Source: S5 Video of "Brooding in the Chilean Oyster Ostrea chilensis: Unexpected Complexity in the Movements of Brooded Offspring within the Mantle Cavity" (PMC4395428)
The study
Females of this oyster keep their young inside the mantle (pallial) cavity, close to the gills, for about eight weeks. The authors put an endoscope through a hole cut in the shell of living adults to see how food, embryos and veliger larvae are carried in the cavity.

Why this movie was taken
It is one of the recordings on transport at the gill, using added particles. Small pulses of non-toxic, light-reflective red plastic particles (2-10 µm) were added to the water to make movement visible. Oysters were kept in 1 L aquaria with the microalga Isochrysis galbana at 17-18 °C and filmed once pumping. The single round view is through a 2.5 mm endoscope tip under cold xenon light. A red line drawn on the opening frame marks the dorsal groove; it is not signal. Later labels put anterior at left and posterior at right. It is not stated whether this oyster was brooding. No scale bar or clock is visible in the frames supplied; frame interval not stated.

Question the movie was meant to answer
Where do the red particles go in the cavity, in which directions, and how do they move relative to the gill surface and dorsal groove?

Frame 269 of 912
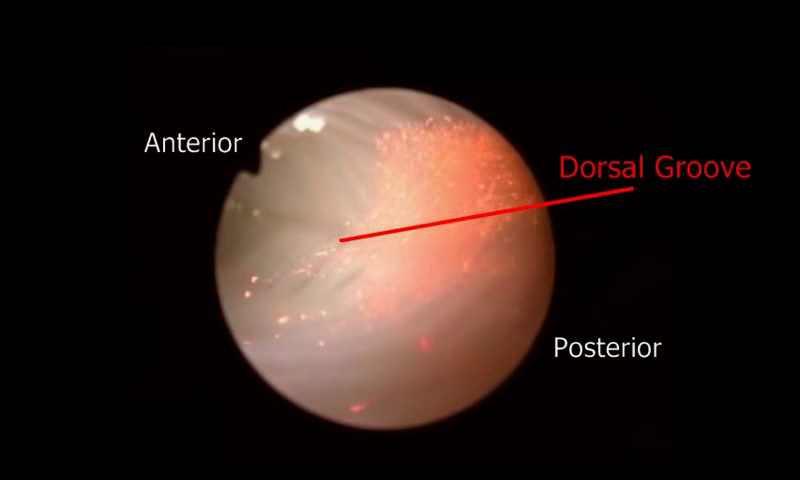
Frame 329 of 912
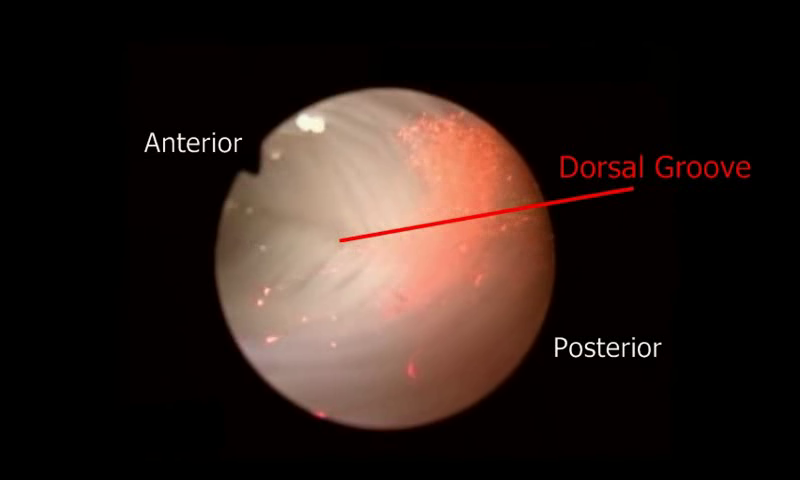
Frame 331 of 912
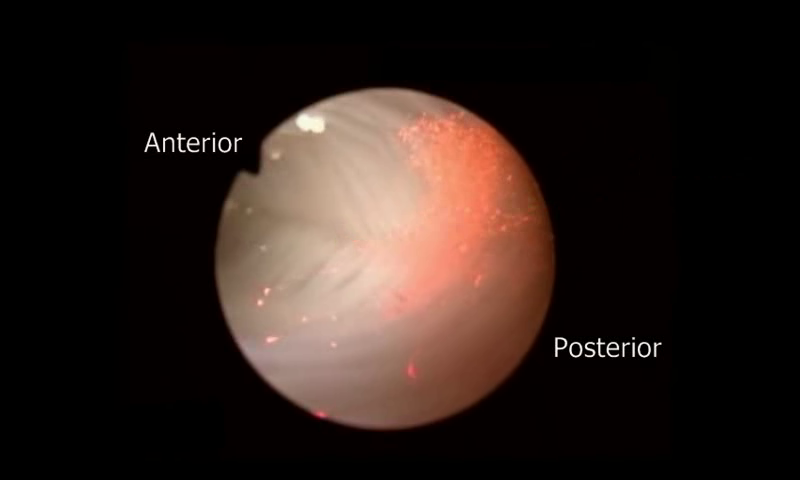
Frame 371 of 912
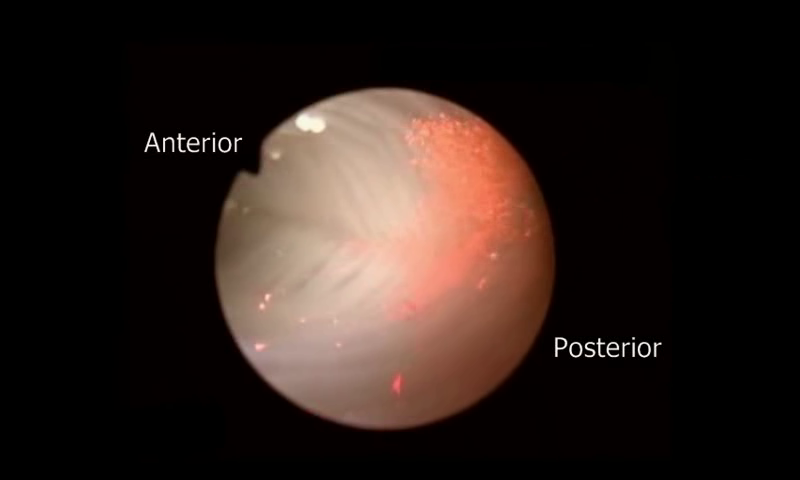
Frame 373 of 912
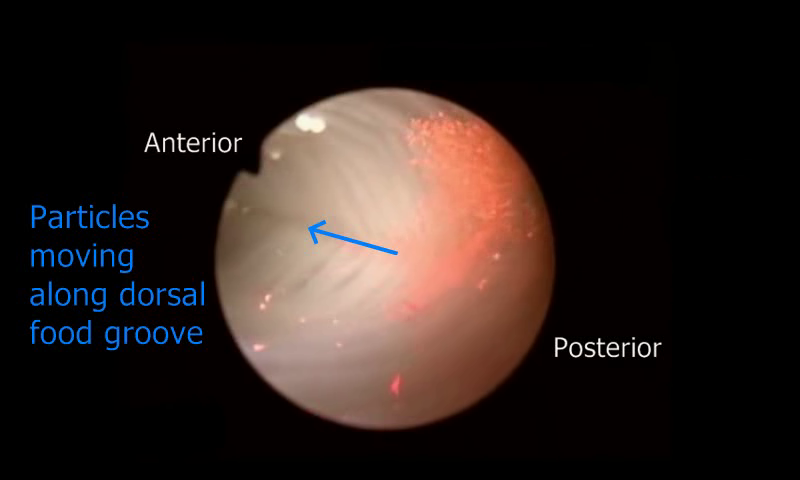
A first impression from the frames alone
Successive large tracer bodies follow one curved lane, ventral first and then anterior. Seen: at least four bodies, followed at about frames 209-329, 183-495, 495-679 and 651-833, take similar curved routes. The longest-followed one moves almost straight ventrally at first, then increasingly anteriorly. The earliest body already travels anteriorly near the ventral edge while that later one is still going ventrally. The turn therefore seems tied to place, not time, which qualifies the summary's statement that paths turn anterior late in the movie. Established: oyster gills have frontal tracts toward the ventral margin and anterior marginal tracts. Inference: the bodies may pass from a ventral tract into an anterior one beside the ventral margin, the nearest thing here to the unseen ventral route. Surface curvature and lens distortion near the edge could exaggerate the bend.

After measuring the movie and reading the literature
Tracer clumps curve forward along the oyster gill
In one recording, four clumps of red tracer crossing an oyster's gill all bent toward the head end on nested paths, and direction mostly depended on where a particle was and not on when it passed, but whether they changed to a different transport tract cannot be seen.

The proposed tract handover could not be tested: the movie has no view of the ventral edge, depth, or lens calibration, and no other opened movie (0 of 5) uses tracer.

The oyster gill gathers particles on its faces and moves them to grooves leading forward to the mouth. The first reader saw large tracer bodies on the lower face go ventrally, then forward, along one lane.

Tracking finds that all 4 of 4 bodies end within 12 degrees of image-forward. Only 1 of 4, body B, begins nearly straight ventrally, at 81 degrees; the others begin at 47-58. B has already turned to 44 degrees well inside the field. D runs obliquely and bends late, on a separate path; A, B and C overlap only low in the view. These are nested paths and not one lane.

Direction depends mainly on place. In 15 of 18 cases where different tracks crossed the same spot over 60 frames apart, headings agreed within 15 degrees; the median difference was 9, against 21-22 after shuffling. Three pairs disagreed by 26-29 degrees, one involving body D. Only 3 pairs are between bodies (5, 12 and 10 degrees), and in all three the later body was slightly more anterior. Position is also a modest linear predictor (28% of variance; time 4%). So a late change of the whole flow is not needed, but a small one is not excluded.

Why the paths bend is undecided. An assumed fisheye correction leaves over 30 degrees of turn for A, B and C at 50-60 degrees half-field, but only 13-16 for D. Averaged images show ridges sweeping image-forward from the dorsal groove, which I infer to be plicae on a convex face. Seven of 15 tracks lie within 10 degrees of them, all small specks; 8 do not, including all 4 bodies. Ridge-following therefore shows that image-forward may still be ventral on this gill, but it does not by itself explain the bodies, which may ride mucus or water above the surface. The scalloped ventral crest, plain in S6 and S1, is not recognisable here, so the marginal-tract idea is possible but unsupported.

The paper states and draws lamella-to-ventral-groove and forward transport. The eight figures opened, including food use and velocity, plot no paths. PMC5825078 measures groove velocity in other bivalves.

I judge this an ordinary instance of known gill transport, measured in one oyster. What is new is small: the paths of four bodies, and evidence that heading there follows position more than time.

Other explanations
1. Bodies carried in water or mucus above the surface (about 25%). For: all 4 bodies cross ridges. Against: no depth evidence; untested.
2. Handover from a frontal ventral to an anterior marginal tract, as proposed (about 20%). For: all 4 bodies become anterior, and veligers in S6 move anteriorly on the crest. Against: no scalloped crest seen in this lower field; turns are gradual and lie at image heights spread from about 100 to 180 px.
3. Lens distortion alone (about 5%). Assumed equidistant fisheye, 50-60 deg half-field: turns remain 51-47 (A), 46-41 (B), 38-33 (C), 49-45 (27), but only 16-13 for D; at 80 deg A 32, B 30, C 16, D 6. Thus D's bend, 1 of 4, could be mainly optical.
4. Flow changing with time (about 5%). Time R2 0.04, but 3 of 18 pairs differ by more than 20 deg and 3 of 3 body pairs shift slightly anterior later.
Rim clipping affects only points beyond about 0.87 R.

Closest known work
PMC4395428 (source, opened): nearest. Same lamella-to-ventral-groove then anterior route. Left as new: only the measured paths of 4 bodies on the second face and the place-versus-time comparison, from one movie. PMC5825078 (opened at passages): endoscopic velocity in the ventral groove of Mytilus and Mulinia, no path shape. PMC8790370 (opened at passages): general suspension-feeder review, nothing on oyster gill paths in those passages. Seven searches found nothing closer; older oyster gill endoscopy papers could not be read, so absence in print is not established.

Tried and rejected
The first tracker fragmented the bodies and was replaced. The first ridge map was contaminated by the rim and redone with a mask. Pre-tracer ridge map: too noisy, disagrees by up to 53 deg for track 82, so no independent confirmation. Track 20 after f337 is a static rim point; removing it did not change the pair result. 'One lane' rejected. My earlier higher weight on ridge-following was lowered because 0 of 4 bodies meet it. Absolute speed not possible: no scale or clock.

